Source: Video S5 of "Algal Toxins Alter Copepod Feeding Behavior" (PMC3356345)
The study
The authors use in-line digital holographic cinematography to film free-swimming wild female copepods, Acartia tonsa, given no prey, a nutritional alga (Storeatula major), or toxic and non-toxic strains of the dinoflagellates Karenia brevis and Karlodinium veneficum, alone or mixed. They score beating of the feeding appendages, hopping and escape reactions.

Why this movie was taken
It is a close view of one copepod with suspended cells around it, to look at how it deals with individual cells. The image is a single greyscale panel made with a red laser (632.8 nm), with no stain or fluorescent marker; objects away from the plane of focus show as concentric rings. Which diet this clip shows is not stated. Holograms were recorded at 250 frames per second (4 ms apart); whether every frame is kept here is not stated. Close views in the study were taken at 5x, about 4.1 µm per pixel, which probably applies here. No clock or scale bar is printed.

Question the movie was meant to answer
What does the copepod do, if anything, with the cells that come near its feeding appendages?

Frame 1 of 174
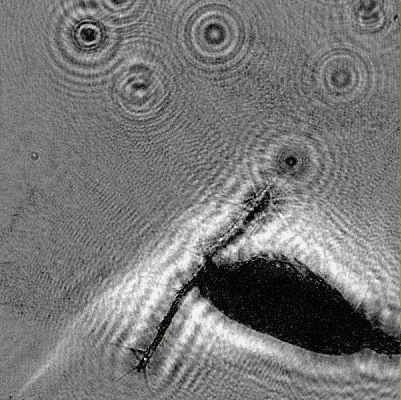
The animal is a female *Acartia tonsa*, a calanoid copepod about a millimetre long, seen as an opaque silhouette. Its prosome tapers toward the narrow urosome, and the two antennules spread from the head with fine setae at the better-resolved tip. In other work these setae act as flow sensors, and some also carry chemoreceptors. *Acartia* is known to switch between two feeding modes: sinking quietly to ambush moving prey, and beating the second antennae and mouthparts in bouts that draw water, with its cells, toward the ventral side. The maxillae and maxillipeds then capture, handle or reject each cell, using touch and chemical cues, so a toxic cell could be refused at several steps. The movie asks which of these steps the animal applies to nearby cells.

At the start the copepod holds its antennules extended, the listening posture compatible with either mode, not the swept-back posture of an escape jump. One margin of the prosome is ragged, probably where the feeding limbs lie, but no limb is clearly extended and one frame cannot show beating. Several suspended cells lie ahead of it, mostly at other depths as their rings show, so the one apparently beside an antennule tip may not be within reach. No capture is visible, and their species cannot be told.

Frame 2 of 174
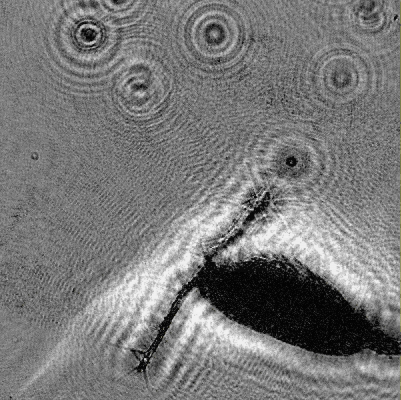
The copepod holds its posture over this interval: its antennules stay extended, its prosome and urosome keep their outline, and the nearby cells keep their places. If frames are consecutive at 4 ms, this stillness says little about feeding mode. Calanoid feeding limbs typically beat at tens of strokes per second, so one interval covers only part of a stroke. A slowly sinking animal or a swimming dinoflagellate would move only a few micrometres or less, about the limit of what can be resolved here.

An escape jump is the exception, because its power strokes take only milliseconds and would already displace the body or fold the antennules. The copepod shows neither, so no jump is under way. The ragged prosome margin shows only slight changes in texture, no larger than the speckle elsewhere, so they are not evidence of beating. No cell is drawn in, touched or rejected.

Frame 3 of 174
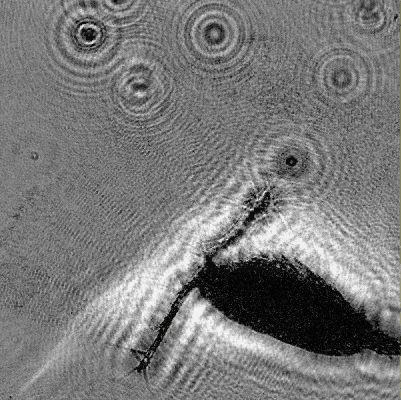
The copepod still shows no response to the cells around it: its antennules stay extended, its prosome and urosome do not shift, and the cell nearest the antennule tip keeps its place. Small changes along the antennular setae and the ragged prosome margin are no larger than the speckle, so I do not read them as setal bending or limb beating.

That cell's stillness does not rule out a feeding current. In other calanoids the current runs at millimetres per second close to the mouthparts but weakens steeply with distance. Out at the antennule tip, a cell would probably drift only a few micrometres in 4 ms, about one original pixel, if these frames are consecutive. The cell may also lie at a different depth from the antennule, so whether the setae could detect it is unknown. Neither capture nor rejection has begun visibly.

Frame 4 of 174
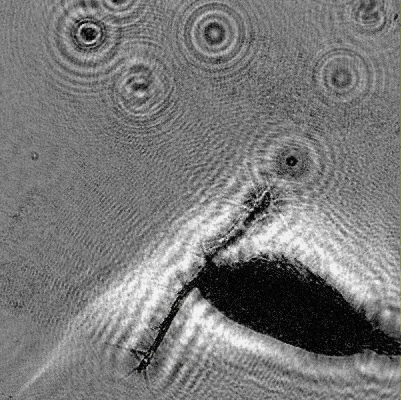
The copepod remains quiet, with its antennules spread and its body in place. The cell beside the antennule tip and its more distant neighbour have not moved measurably toward the animal or away from it. The slight changes around the antennular setae and along the ragged prosome margin are still within the speckle.

If the frames are consecutive, about 12 ms have now passed since the start. At a beat of tens of strokes per second, that is roughly a quarter to half of a stroke cycle, enough for a beating limb to change position noticeably. The lack of such a change leans slightly toward a pause between feeding bouts, but the opaque prosome could hide limbs beating in front of it or behind it. The animal has shown no visible reaction to the nearby cell, and whether it has detected the cell remains unknown.

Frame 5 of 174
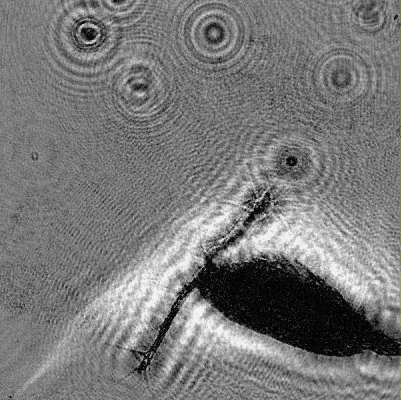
The copepod remains quiet, but she has begun to drift: her body has shifted by about 5 µm since the start, tailward and toward her dorsal side, while the cell beside the antennule tip has moved less. At 4 ms per frame that is roughly 0.3 mm per second, a speed that would fit passive sinking. Her antennules stay spread, and the setae at both tips and the ragged prosome margin differ only by speckle, so neither setal bending nor limb beating is shown.

If frames are consecutive, about 16 ms have passed. In other work, *Acartia* starts an escape within several milliseconds of a sudden water disturbance, so an above-threshold disturbance early in the clip would probably have triggered a jump by now. Its absence suggests that the nearby cell is not creating such a disturbance at the setae, as expected for a small, slow or drifting cell. That says nothing about whether the animal senses the cell chemically or would accept it as food, because a feeding response could be slower and would involve limbs that are not resolved here.

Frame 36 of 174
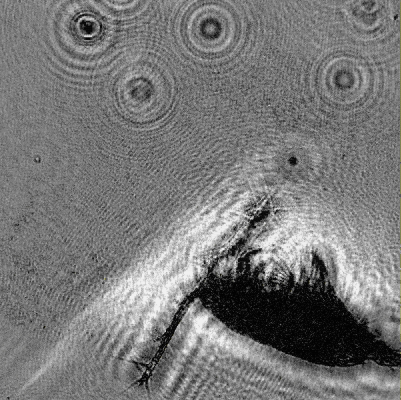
The copepod has begun moving its feeding limbs. They stay folded against the ragged prosome margin through frame 34, start to lift in frame 35, and by frame 36 are spread outward with fans of setae. This confirms that margin as ventral and supports the earlier guess of a pause. The forward group is probably second antennae and mouthparts, and the rear one may be maxillipeds. The antennules stay spread and the body does not lurch, so this is not an escape jump. Opening the setal fans would begin to move water, and cells with it, toward the mouth.

Before this, the animal shifted slightly relative to most cells, consistent with slow sinking. The suspended cells moved small distances in different directions, suggesting that some swim. The cell near the antennule tip barely moved and has not been drawn in. No cell is visibly captured or rejected, so whether a detected cell or an internal rhythm triggered the movement is unknown.

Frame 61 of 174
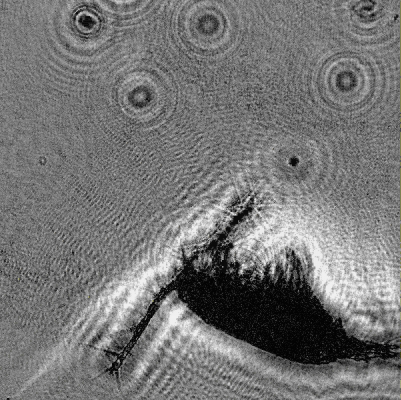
The copepod has gone straight from rest into rhythmic beating: the first opening of the limbs was the first stroke of an unbroken train, with the next openings four, eight and twelve frames later. Her second antennae and mouthparts, as tentatively identified earlier, fold toward the ventral surface and spread again about every four frames. That is roughly 60 strokes per second if frames are 4 ms apart, within the 30–70 per second reported for planktonic copepods [PMC6882890], though so few samples per stroke could misstate the rate. The spread posture recurs each time, so this is a steady feeding-type bout.

The beating probably also propels her, because the slow sinking-like drift reversed as it began. She has advanced headward by roughly an eighth of her prosome length, close to 1 mm per second, with her antennules spread, while the surrounding cells shift far less. This is gradual swimming, not an escape jump.

The cell beyond the ventral-side antennule tip hardly moves, and the gap widens as the tip advances. A small particle ahead has drifted toward the animal at about 0.2 mm per second, which could be feeding current or its own swimming. No capture or rejection is visible.

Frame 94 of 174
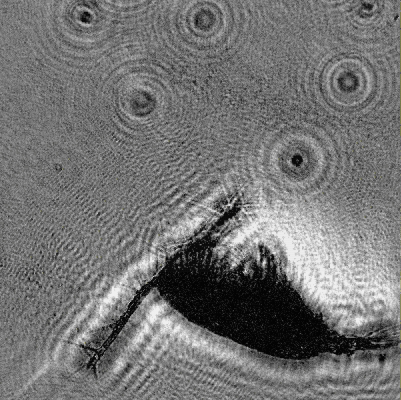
The copepod sustains its feeding-type bout. Its limbs still fold and spread in about four frames, and the spread posture matches the earlier one, so the beat has neither stopped nor visibly slowed. The animal has swum forward by another tenth or so of its prosome length with its antennules still spread, again without a jump.

The cell near the ventral antennule tip has hardly moved sideways, so the widening gap is mainly the copepod's own advance. Its rings have strengthened, suggesting movement in depth, probably by swimming. It has not been drawn in. The small particle ahead has more than doubled its speed, to nearly 0.5 mm per second, as it closes on the animal and its ventral side. The larger cells, probably at other depths, keep their slow separate paths at 0.1–0.2 mm per second. Speeding up on approach is what a feeding current would do, so the case for one is stronger, although swimming remains possible.

The limbs briefly enclose a rounded, ring-textured gap as they reopen. The same gap was already there at the first opening, before any current could have delivered a cell, so overlapping setae are more likely than a newly caught cell. Neither capture nor rejection is established.

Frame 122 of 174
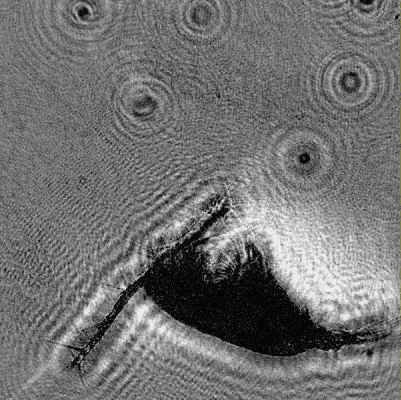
The copepod keeps up its feeding-type bout: its limbs again spread, close against the ventral side and return to the same open posture four frames later, with no clear slowing. With its antennules still extended, it has swum headward by less than a tenth of its prosome length, so the same beat probably still provides both thrust and suction.

The small particle ahead has continued toward the head, covering twice the distance the animal advanced, and its speed has doubled again to about 1 mm per second while most larger cells barely shifted. A particle that keeps accelerating as it nears the limbs, and moves several times faster than any other cell in view, fits entrainment into a feeding current reaching ahead of the antennules better than self-propulsion. The cell beyond the ventral antennule tip moves slightly away and is not being collected.

The ringed patch among the limbs returns within one beat, and radiating setae border it when they open. This favours a gap framed by setae, with its diffraction, over a captured cell, but a cell held there cannot be excluded. No entry, handling or rejection of a cell is visible.

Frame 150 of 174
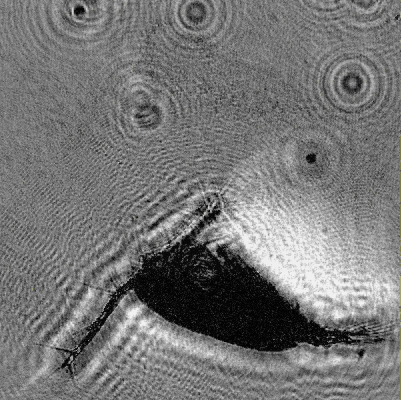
The copepod's feeding current now looks real: the small particle ahead has travelled about a third of a prosome length toward the inner part of the ventral-side antennule and now lies about 0.15 mm ahead of it. It can be followed without a break, averaging about 2.5 mm per second since the last note and about 4 mm per second at the end, if frames are 4 ms apart and the prosome is about 0.8 mm. That is ten or more times faster than the other cells in view, and it accelerates as the gap closes, so suction is much more likely than self-propulsion.

The limbs still close and spread on a cycle of about four frames, with the antennules extended, and the animal has swum forward by less than a tenth of its prosome length. The cell beyond the ventral antennule tip again moves slightly away, so it is probably outside the fast flow, to the side or at another depth.

The ringed patch recurs at the same beat phase, again favouring a gap between limbs. The particle has not visibly reached the mouthparts, and neither capture nor rejection is seen.

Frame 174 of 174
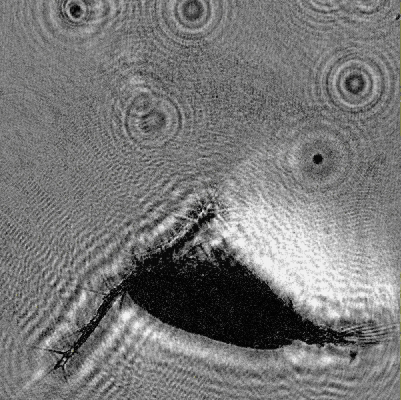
The copepod ends the clip still beating its feeding limbs and swimming slowly headward, without an escape. The setal fans close and spread as before, about 60 strokes per second if frames are 4 ms apart, and the body advances by only about a twentieth of its length with the antennules extended.

The small particle can no longer be distinguished: it is lost as it enters the diffraction fringes along the antennule. At its last speed it could have reached the limbs within this interval, so the current may have carried it past the antennule or behind the opaque head, but its disappearance is not evidence of capture. At two successive late openings a compact dark spot, about 35 µm across, sits between the limbs. It could be a cell, but it looks larger than the particle and similar dark patches appear in earlier beats, so crossing limbs are at least as likely.

The cell beyond the ventral antennule tip moves a little farther rearward, at roughly 0.3 mm per second on the assumed scale. Swimming or weak flow past the animal could explain this; it is neither collected nor visibly rejected. The ringed patch again opens into a setae-framed gap, supporting the gap interpretation. The movie thus shows sustained feeding-type beating and probable suction, but no resolved decision about any single cell.

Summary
This female *Acartia tonsa* passed from a quiet, slowly sinking state to active suspension feeding-type behaviour. Times assume 4 ms per frame. For the first 0.14 s (frames 1–34) her feeding limbs stayed folded, and her steady drift fits sinking at roughly 0.3–0.4 mm/s, if the prosome is about 0.8 mm long. Over frames 35–36 the second antennae and mouthparts, as tentatively identified, opened their setal fans. That was the first stroke of an unbroken beat of about 60 strokes per second, within the range reported for planktonic copepods [PMC6882890]. It lasted to the end, for at least 0.55 s.

The beat at once replaced sinking with headward swimming and probably pulled water toward the ventral side. A small particle ahead sped up as it approached, from about 0.2 mm/s early in the bout to about 4 mm/s near frame 150, when it was about 0.15 mm from the ventral antennule. Most larger cells, probably at other depths, kept to 0.1–0.2 mm/s. In other calanoids such currents deliver cells to mouthparts that sort them by touch and chemistry. Her antennules stayed spread, with no escape jump.

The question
The movie answers partly. The copepod starts beating her feeding limbs (frames 35–36), keeps beating (frames 36–174), and very probably draws at least one small particle toward herself (frames 61–150). Its fate is unresolved, because it is lost in the antennule's fringes soon after frame 150. The cell beyond the ventral antennule tip is neither collected nor visibly pushed away.

No frame clearly shows a cell being seized, handled, eaten or rejected. The ringed patch among the limbs is present from the first opening and recurs with each beat, so it is more likely a setae-framed gap than a captured cell. A compact dark spot between the limbs at frames 168 and 172 appears about when the particle could have arrived, but it looks larger than the particle and similar patches occur in earlier beats. Sustained beating alone does not show ingestion or reveal the diet.

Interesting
1. Her swimming slows far more than her beat: from about 1 mm/s at first to 0.3–0.4 mm/s after frame 122, on the assumed scale, while the stroke rate falls only about 4% (roughly 62 to 59 per second). Limb angle or body posture may shift effort from thrust to suction, or she may be turning in depth; both antennules swing together by about 8° in the image while the body axis shows no matching turn, which could be a slow roll. The slowing is fairly certain, its cause is not. Three-dimensional limb tracking with particle velocimetry would separate these.

2. The cell beyond the ventral antennule tip moves rearward faster during the bout, from under 0.1 to about 0.3 mm/s, but only after frame 61, well after beating began. The feeding current may carry some nearby cells past the animal instead of to the mouth, yet the delay leaves swimming just as possible. My confidence is low. Inert beads at known depths would test this.

3. A dark particle behind the prosome, beside the urosome, keeps pace with her from about frame 70, soon after it enters view, to frame 174. It could be attached, perhaps debris, an epibiont or a displaced spermatophore, or trapped in her wake. The co-movement is fairly sure, its identity unknown. Refocusing the holograms at its depth and examining the recovered female would help.

